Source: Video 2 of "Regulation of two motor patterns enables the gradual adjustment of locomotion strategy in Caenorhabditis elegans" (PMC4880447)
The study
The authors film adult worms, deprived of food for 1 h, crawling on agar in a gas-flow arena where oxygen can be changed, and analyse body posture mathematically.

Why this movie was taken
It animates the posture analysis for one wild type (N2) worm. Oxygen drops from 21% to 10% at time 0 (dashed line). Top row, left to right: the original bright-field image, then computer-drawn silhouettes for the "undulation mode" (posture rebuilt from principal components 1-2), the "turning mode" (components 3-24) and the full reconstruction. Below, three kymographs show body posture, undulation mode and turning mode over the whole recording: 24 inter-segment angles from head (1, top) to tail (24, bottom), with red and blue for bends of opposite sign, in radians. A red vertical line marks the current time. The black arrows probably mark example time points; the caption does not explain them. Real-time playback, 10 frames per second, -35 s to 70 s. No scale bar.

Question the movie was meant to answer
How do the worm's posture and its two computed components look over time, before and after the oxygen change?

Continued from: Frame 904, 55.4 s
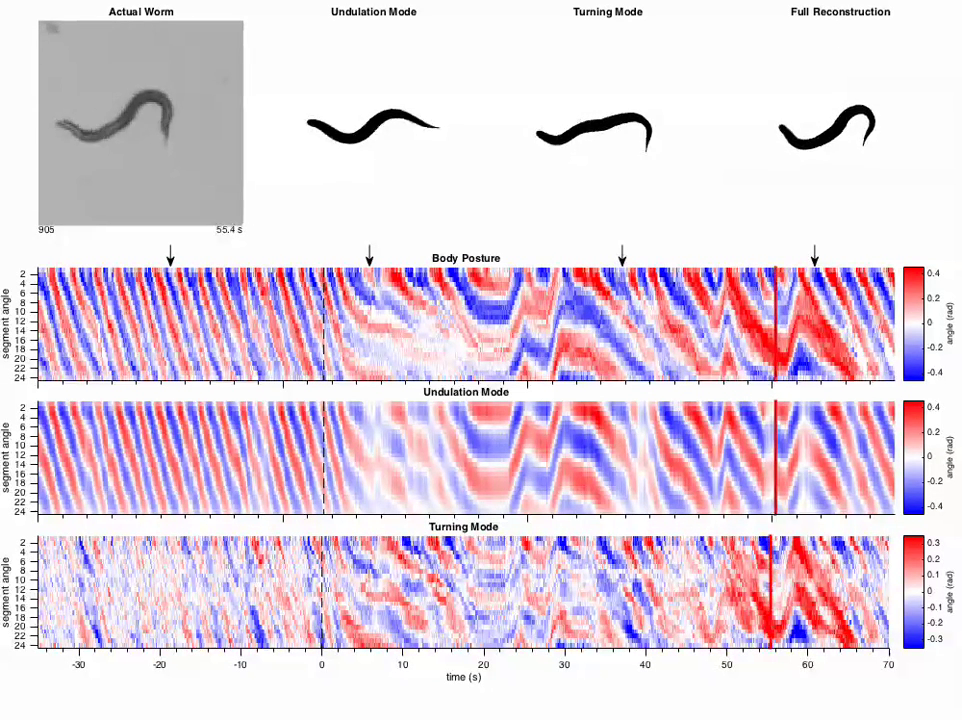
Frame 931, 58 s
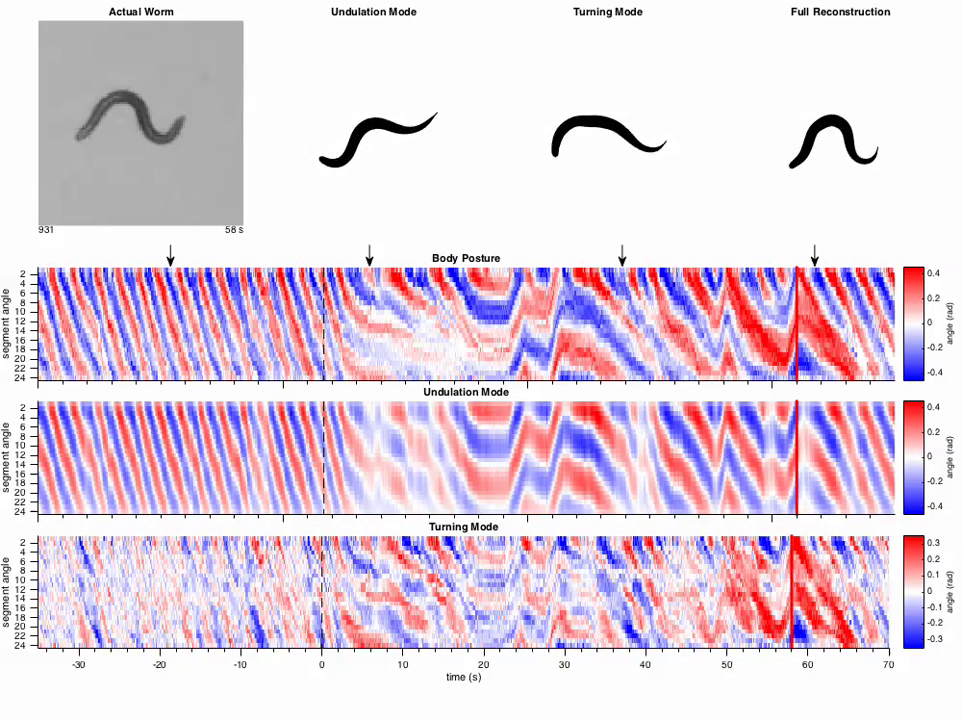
The worm begins a fourth reversal at 10% oxygen, so the deep bend that was running out at the tail never leaves it. Until about 57 s the fold sits in the rear quarter and the body barely moves past a mark on the agar. The wave then flips: by 58 s the fold has moved forward to about midbody, and the tail has curled to the opposite side. The agar mark leaves view on the head side, as expected if the worm backs away tail first.

The bend moves nearly a third of the body length in roughly one second, about four times faster than its slow passage toward the tail, and the worm backs up at about its pre-drop crawling speed. AVA-type command neurons and A-type motor neurons have probably taken over, again showing that the muscles can work quickly.

The turning silhouette's arch also moves forward while the undulation wave runs backward along its cycle. The one-sided bend therefore seems to be carried by whichever wave is active, rather than belonging only to forward crawling.

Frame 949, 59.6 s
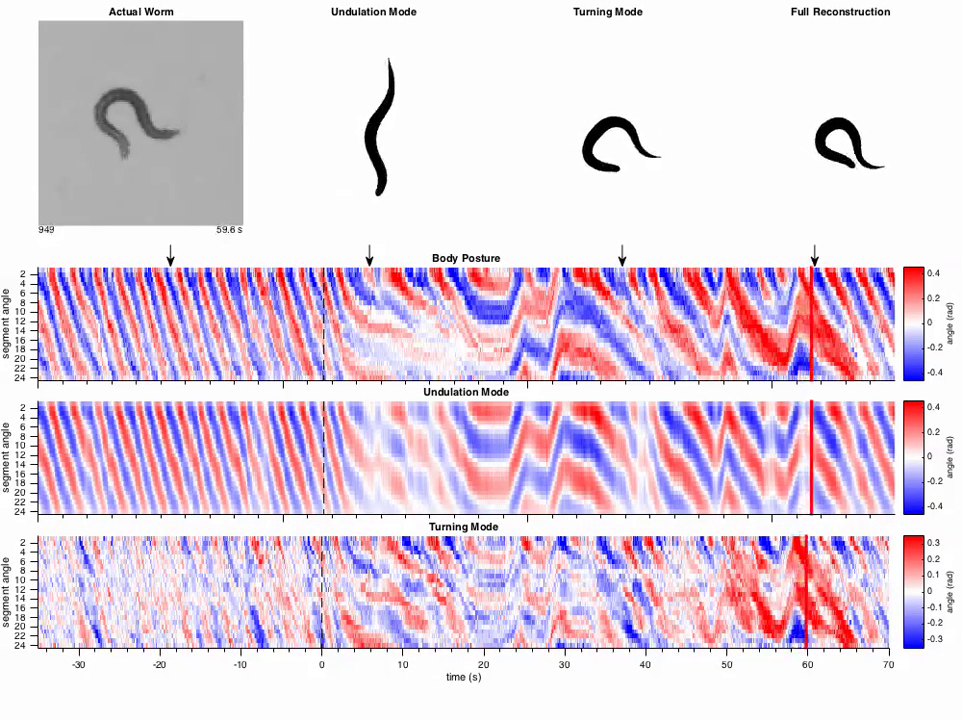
The worm ends its fourth reversal almost at once and folds into a second omega-like turn, still at 10% oxygen. My previous note therefore caught this reversal near its end. The bend carried forward from the rear stays in the front half while the head curls into it between 58.2 and 59 s, turning an open arch into a deep hook. Its turning signal has the same sign as the 51 s turn, so the worm folds toward the same side again, consistent with the ventral bias known from other work. SMD and RIV neurons are probably contracting head and neck muscle on that side.

The undulation silhouette is almost straight near 58.6-59 s, when the turning silhouette accounts for nearly the whole posture: one-sided bending persists while the rhythm passes through a lull. By 59.6 s a shallow S has returned, the tail's opposite curl has relaxed and the head tip has swung sharply outward. The real worm still leaves a gap between head and body, although the reconstruction nearly closes it. Forward drive is probably returning.

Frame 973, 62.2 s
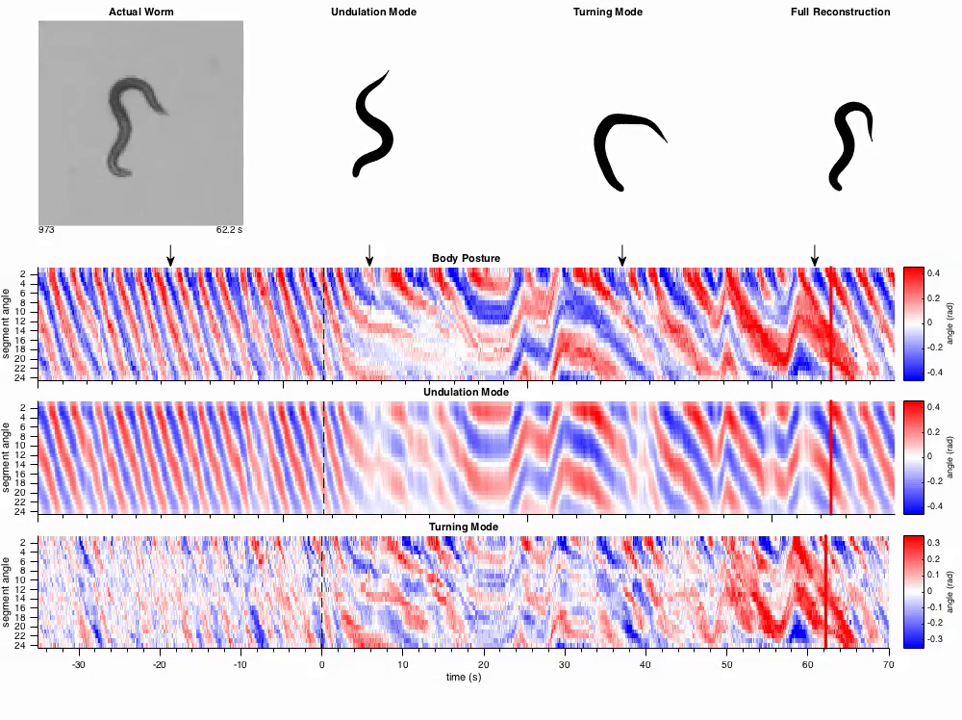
The worm crawls forward out of its second deep turn, still at 10% oxygen, and this time the body relays the fold without a stall. From 59.6 to 62.2 s the fold moves from the front half into the rear half, about as fast as the first fold moved before it stalled, and the head draws away from the tail, so no closed omega forms. The front now heads roughly 130° away from the line of the tail, a large reorientation.

Head bending runs on at the same time. The head swings outward until about 61 s, hooking away from the tail, then back toward the fold side by 62.2 s, and its outward bend is already following the fold down the body. SMD-type head motor neurons are probably alternating while B-type neurons pass each bend on.

The undulation silhouette deepens from a shallow S to a strong one, whereas it flattened as the first fold stalled. This supports my inference that forward drive was returning, although the animal still advances at only about a third of its pre-drop speed. The turning silhouette's arch also shifts rearward, so the one-sided bend travels with the restored wave.

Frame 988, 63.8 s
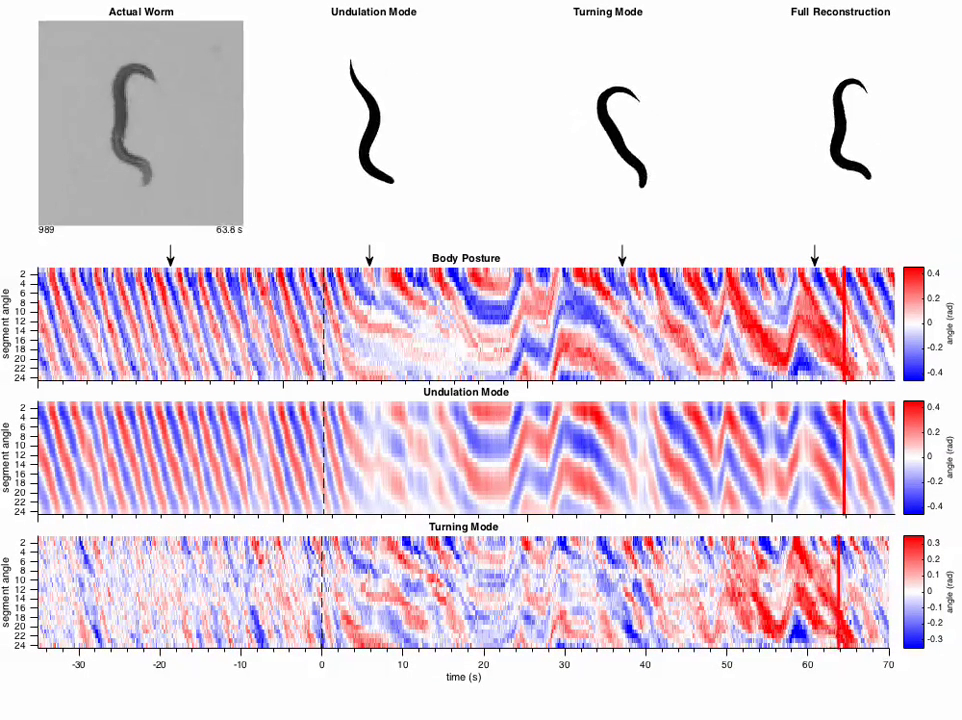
The worm completes its second deep turn by crawling out along the new heading, still at 10% oxygen. The fold moves on into the tail region, beyond the point in the rear quarter where the first fold stalled and was pulled back by a reversal. The tail is still hooked at 63.8 s, but the body ahead of it has largely opened, and a mark on the agar slips tailward by roughly a tenth of a body length, confirming modest forward thrust.

The head keeps bending toward the fold side until about 63 s, then swings the other way, and that earlier head bend is already passing into the front body. Head motor neurons are therefore probably alternating in step with B-type relay, rather than uncoupled from it as during the stop.

The turning silhouette straightens in front and keeps a tight hook at the tail, while the undulation S moves on tailward. One-sided bending has probably ended at the head and is being carried out of the body as rhythmic crawling takes over.

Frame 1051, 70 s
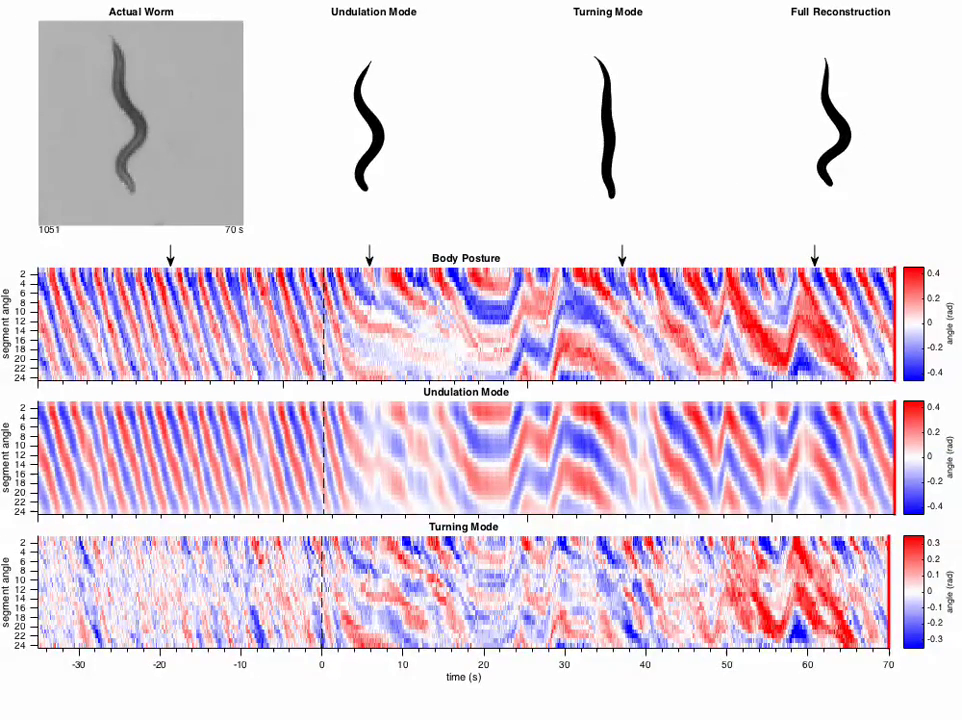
The worm carries the last of its deep turn out through the tail and returns to regular forward crawling, still at 10% oxygen. The tail hook is still present at 64.8 s but gone by 65.8 s, and no reversal interrupts it this time. Nearly two undulation cycles pass from head to tail over the interval, and the body holds its new heading.

Each cycle takes about three and a half seconds, against two and a half before the drop, and the worm advances at 0.09-0.14 body lengths per second, about two-thirds of its earlier speed. The B-type drive I judged partial at 41-49 s has therefore probably recovered further, but not fully. The full-body S is again largely reproduced by the undulation silhouette, while the turning silhouette straightens except for a mild arc near 67-68 s, probably a small steering bend like those at baseline.

Because oxygen stayed low, recovery needs no return of oxygen. Adaptation of the oxygen-sensing response or a shift in command-circuit state could explain it. Six seconds in one worm cannot show that it lasts, as an earlier crawling bout ended in reversal.

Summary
The worm crawls by relaying alternating dorsoventral bends along its body-wall muscle. In other work, B-type motor neurons drive forward waves, A-type neurons drive reversals, and head motor neurons add steering bends. At 21% oxygen, each undulation cycle took about 2.6 s and the worm advanced at about 0.17 body lengths per second, with steering turns near -29 and -9 s and a swing-back near -5 s. After the drop to 10%, it braked from about 2.5 s and nearly stopped by 5 s. Its head kept swinging widely at about half the old rate, but the bends mostly faded near midbody. It then held a fixed bend from about 19 to 22.5 s. Short reversals followed near 24, 28, 49 and 57.5 s, separated by slow or fluctuating forward waves, and the last two led into deep turns toward the same side. From about 65 s, regular crawling returned at about two-thirds of its former speed although oxygen stayed low. Probably the oxygen drop, sensed by neurons such as BAG (PMC3650002), shifted command-circuit state. Fast reversals and deep folds argue against muscle energy shortage.

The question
For this one worm, the movie answers clearly. Before the drop, the undulation component is a regular travelling wave that nearly reproduces the posture, while the turning component is weak apart from brief steering bends. Afterward, undulation slows, fades, stands still and changes direction, while turning becomes stronger and more structured. At 9.4 s both components are needed to describe a head-only bend; at 51 s turning supplies most of the deep fold; at 58 s its arch moves with the reversal. By 70 s undulation dominates again. The components are mathematical, not separate circuits. One worm only partly supports oxygen as the cause, but in the study's companion movie of the same shift all nine N2 worms shown also slow, to about half speed; a constant-oxygen control is still missing.

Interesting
1. The head keeps bending while the body is nearly still (about 5-16 s). Its swings stay as wide as before but come about half as often, so low oxygen may slow the head rhythm and also weaken B-type relay. The uncoupling is clear; the mechanism is a guess. Calcium imaging of head and B-type motor neurons during the drop, in wild type and BAG-ablated worms, would test it.

2. The first two reversals end without deep turns, but the last two lead into folds toward the same side. All four are short, less than one undulation cycle, whereas touch-evoked omega turns usually follow long reversals (PMC3614513). Reversal circuits may gain access to a ventrally biased turning circuit as search develops. Confidence is low with four events. Scoring many worms with the vulval side identified, and silencing SMD or RIV, would test this.

3. Regular crawling returns at 10% oxygen, but not to full speed. Sensory adaptation or a spontaneous state change could explain it. In the companion movie about three of nine worms are back near their earlier speed by 80-100 s, so recovery seems to vary between animals. Longer recordings with BAG and AVA imaging, alongside worms kept at 21%, would separate these.

